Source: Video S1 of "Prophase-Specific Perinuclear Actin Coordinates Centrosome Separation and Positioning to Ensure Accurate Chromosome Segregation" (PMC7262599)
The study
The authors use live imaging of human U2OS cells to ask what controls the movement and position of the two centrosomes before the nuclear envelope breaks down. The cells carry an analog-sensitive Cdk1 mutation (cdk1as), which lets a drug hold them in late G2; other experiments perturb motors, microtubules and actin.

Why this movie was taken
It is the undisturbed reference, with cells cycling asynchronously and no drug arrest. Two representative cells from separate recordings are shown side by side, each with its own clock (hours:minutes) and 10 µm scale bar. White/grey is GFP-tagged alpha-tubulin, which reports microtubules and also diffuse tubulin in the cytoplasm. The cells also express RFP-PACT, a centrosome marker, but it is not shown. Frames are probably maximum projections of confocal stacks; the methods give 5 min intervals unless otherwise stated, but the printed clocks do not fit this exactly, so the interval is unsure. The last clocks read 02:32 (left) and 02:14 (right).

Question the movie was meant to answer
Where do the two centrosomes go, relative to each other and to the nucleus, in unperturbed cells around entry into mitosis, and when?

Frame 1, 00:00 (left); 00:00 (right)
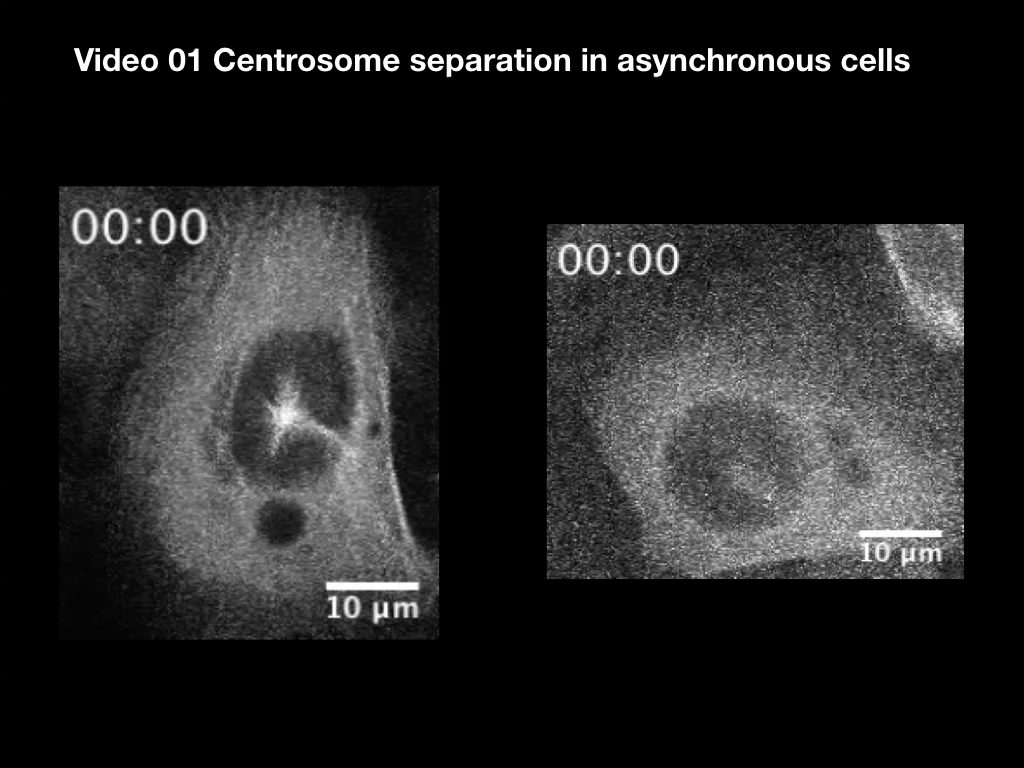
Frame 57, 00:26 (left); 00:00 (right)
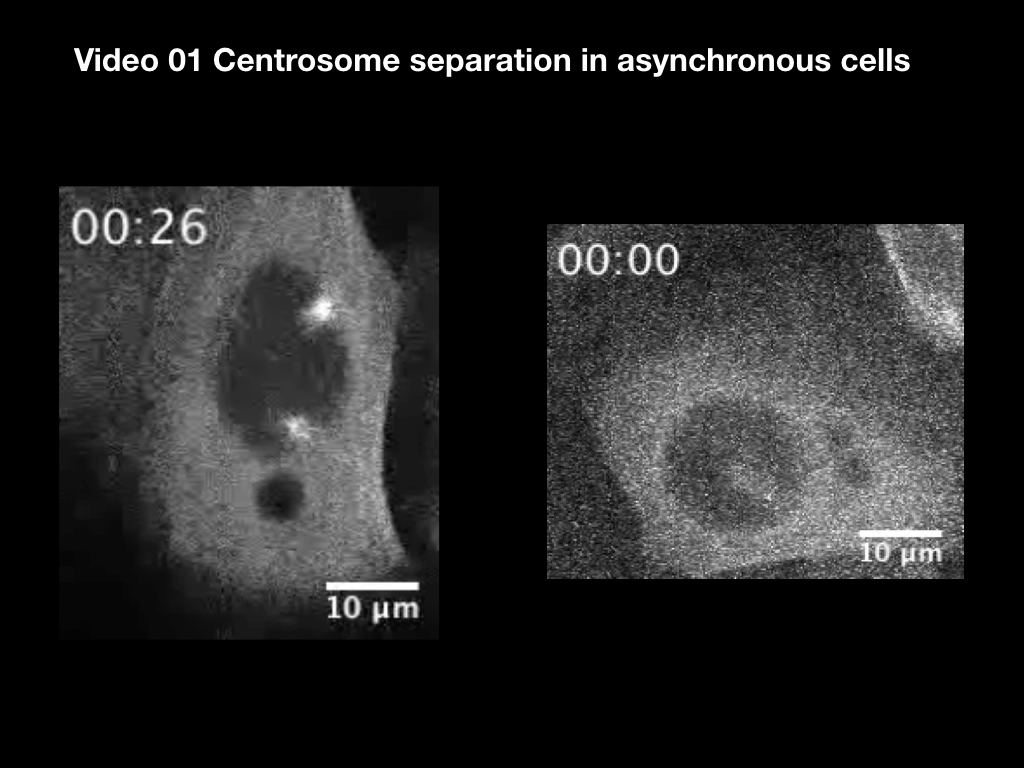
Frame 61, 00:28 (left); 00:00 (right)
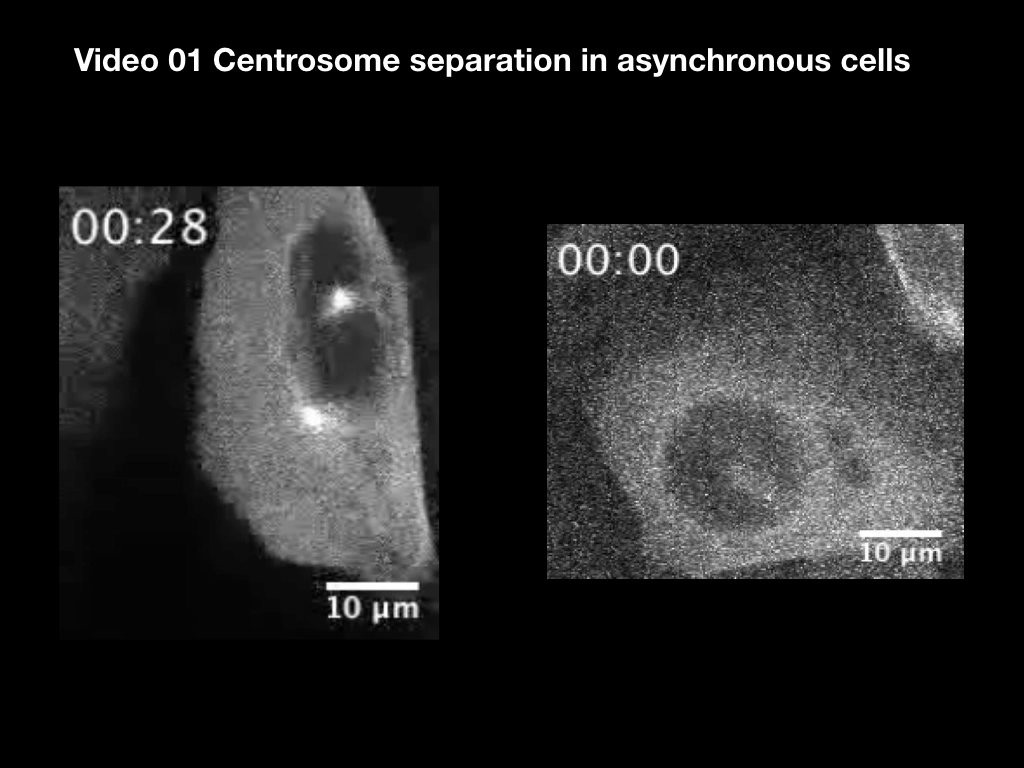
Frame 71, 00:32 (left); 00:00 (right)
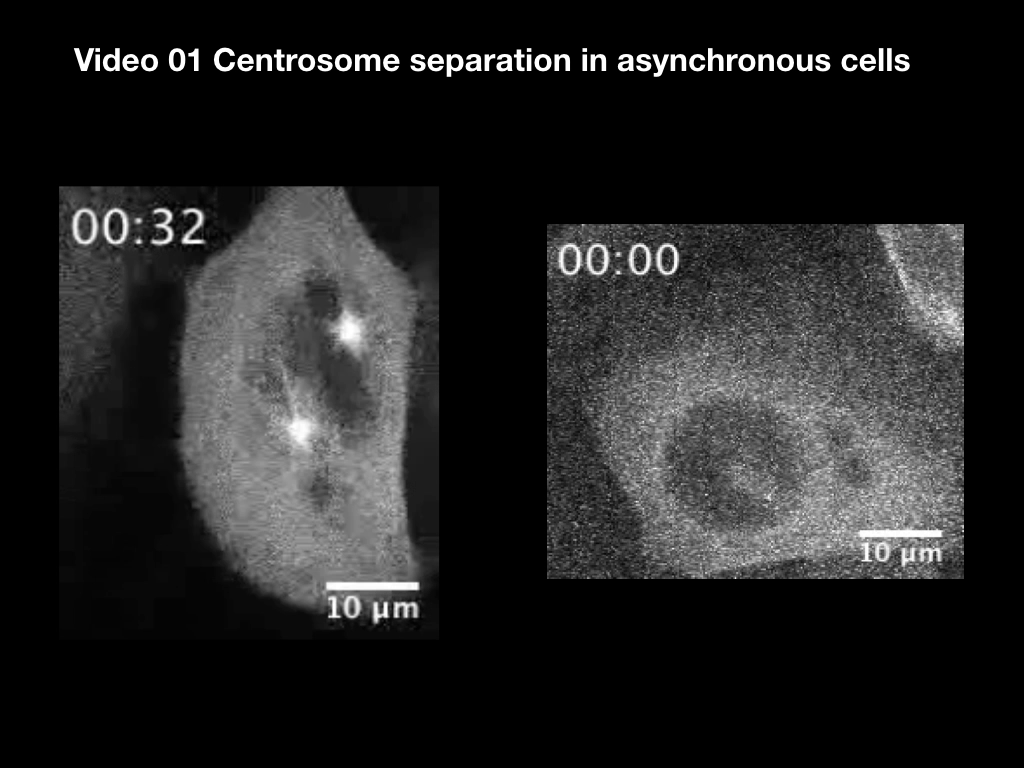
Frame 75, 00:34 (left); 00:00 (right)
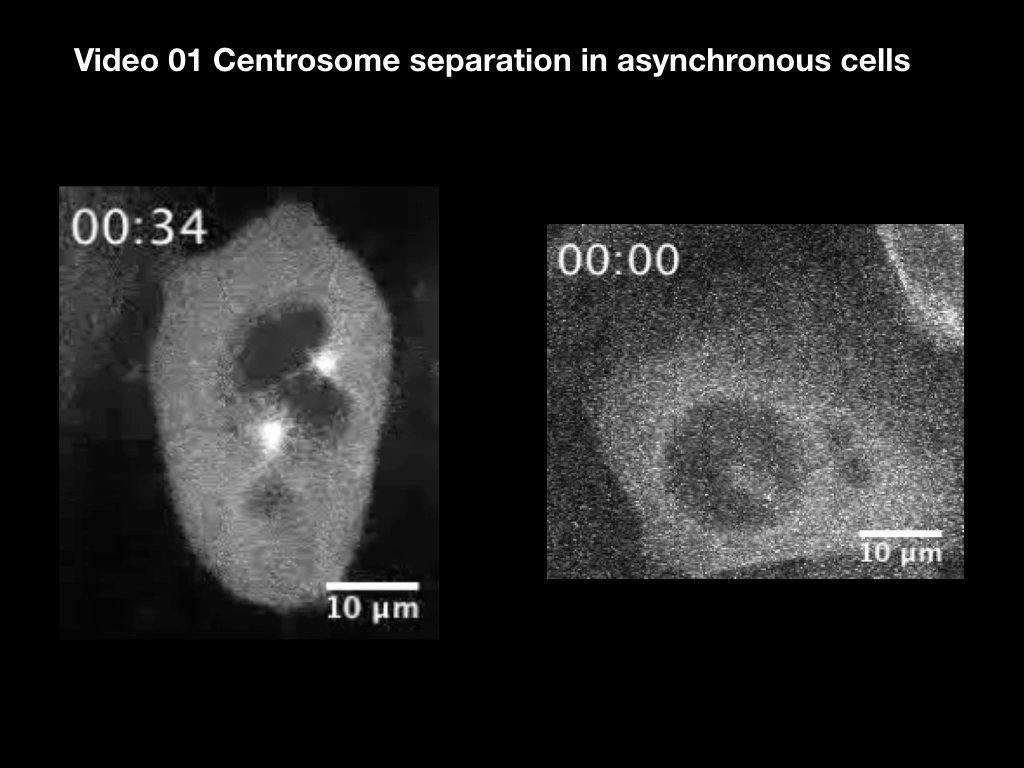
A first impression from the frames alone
The nuclear cleft is present when a microtubule tract runs through it, absent when the tract is gone, and present again when an aster-linked bundle appears. Seen: at 00:00-00:06 the nucleus is cleft and a thick tract runs from the aster to its edge. By 00:16 the tract is gone and the nucleus is a smooth oval, and it stays largely uncleft to 00:26. At 00:34-00:40 two lobes flank a bundle that finally spans both asters. Known: dynein can pull and fold the envelope along centrosomal microtubules in prophase. Inference: this on-off-on pattern suggests a reversible cinch, where losing long interphase microtubules relaxes the fold and mature asters then re-fold the nucleus and fix the pair's axis just before breakdown. The notes treat the early cleft and late cleft mostly as separate episodes. Caveats: one cell, an abrupt jump at 00:26-00:28, and projection or focus changes could hide a permanent fold.

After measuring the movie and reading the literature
Nuclear dents come and go with microtubule asters
In one of three undisturbed human cells viewed, the dividing cell's nucleus looks dented where a centrosome's microtubules reach its edge, becomes smooth for a few minutes as the centrosomes part, and is dented again at each centrosome before it opens; the cause is untested.

Microtubules are known to deform the nuclear envelope before it breaks down. The question is whether a U2OS nucleus is cleft, smooth and cleft again with its microtubule tract, and whether that is a reversible cinch that sets the axis of the centrosome pair. The decisive tests, an envelope marker in 3D and cutting the microtubules, are not available here, so cause is untested.

The on-off-on pattern is seen in 1 of 3 unperturbed cells viewed. At 00:00-00:06 an unsplit aster sends a thick tract to a notched rim. The tract fades as the aster splits from 00:08. A rim-connected intrusion, aster included, is 6-7 um deep to 00:12, zero at 00:14-00:16, and back at 00:18 at the lower centrosome; a second notch is at the upper one by 00:24. A metric that masks the asters already falls by 00:08 and stays low at 00:18-00:26, so the length of the smooth interval depends on the method and the renewed notches may be partly aster light. Two lobes with a bundle are clear at 00:34-00:40.

A vacuole of steady area argues against gross defocus to 00:26. Tilt or unfolding is not excluded: the silhouette grows 40% by 00:08 and a pale lobe appears. A jump at 00:26-00:28 shrinks the silhouette to 109 um2, so the episodes cannot be compared in depth.

By eye, dents at asters move or close in 3 drug-arrested cells: both in Video S2 and one in S6. With the left cell of S1 that is 4 of 9 cells; the other five show no deep dent in the frames sampled. In S2 a bright tract also lies on a round nucleus, so a tract is not sufficient.

The best-supported reading, inferred, is local deformation of the envelope where an aster meets the nuclear edge. A projection effect is a serious rival. A tract that cinches the nucleus and fixes the final axis has little support: renewed notches precede the bundle.

The paper prints these stages in Figure 1A but word searches found no discussion of dents. Figures 2-4, 6, 7 and mmc10 were not opened. PMC10338514 reports centrosome-linked invaginations before breakdown as irreversible and reversible ones as unrelated to microtubules. What is left as new is one early, reversible, aster-linked dent in one cell: a modest lead.

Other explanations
1) Optical or geometric, about 0.35: a lasting groove, or an aster projected onto the nuclear edge, looks like a changing dent as the nucleus tilts, rises or rotates. For: silhouette up 40% by 00:08, pale lobe fading in, Methods state maximum projections of 7.7 um stacks, small masked signal at 00:18-00:26. Against: steady vacuole, and a smooth rim at 00:14-00:16 in both metrics. 2) Reversible cinch by a tract that then fixes the pair's axis (first reader), about 0.05: for, tract and cleft fade together at 00:06-00:14, and the late cleft lies along the pair at 00:40. Against: renewed notches precede the bundle; one cell; axis effect untested; splice-like jump between episodes. 3) Chromatin-condensation-driven inward fluctuations (PMC10338514), about 0.05: against, those lie far from centrosomes; these are at asters.

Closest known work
Nearest opened: PMC10338514 (passages). HeLa late G2 and prophase nuclei with emerin and tubulin; wide, deep, irreversible invaginations from centrosome pressure lead to breakdown, while reversible inward fluctuations arise away from centrosomes and microtubule bundles. Same: centrosome-linked deep dents before breakdown; the dents from 00:18 on fit this. Left as new: only the earlier aster-linked dent of 1 cell, which vanished about 28 min before nuclear contrast was lost (00:14 to 00:42). That paper cites Beaudouin 2002 for microtubule tension tearing the envelope; PMC8014196 (passages) cites Georgatos 1997, whose title states microtubule-driven deformation of the nuclear membrane. Neither original was opened. PMC2850381 (opened, word search without match): BICD2 recruits dynein to pores in G2, from its abstract. Abstract listings only: PMC516025, PMC10791920.

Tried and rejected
Solidity and convex-hull deficit were corrupted by aster holes and vacuole merging. Masked hull fraction is kept as a second metric and partly disagrees with a check. Automatic segmentation in S2 and S6 failed and is not used. Gross focus drift was checked with the vacuole and found unlikely to 00:26. Duplicate frames were checked.

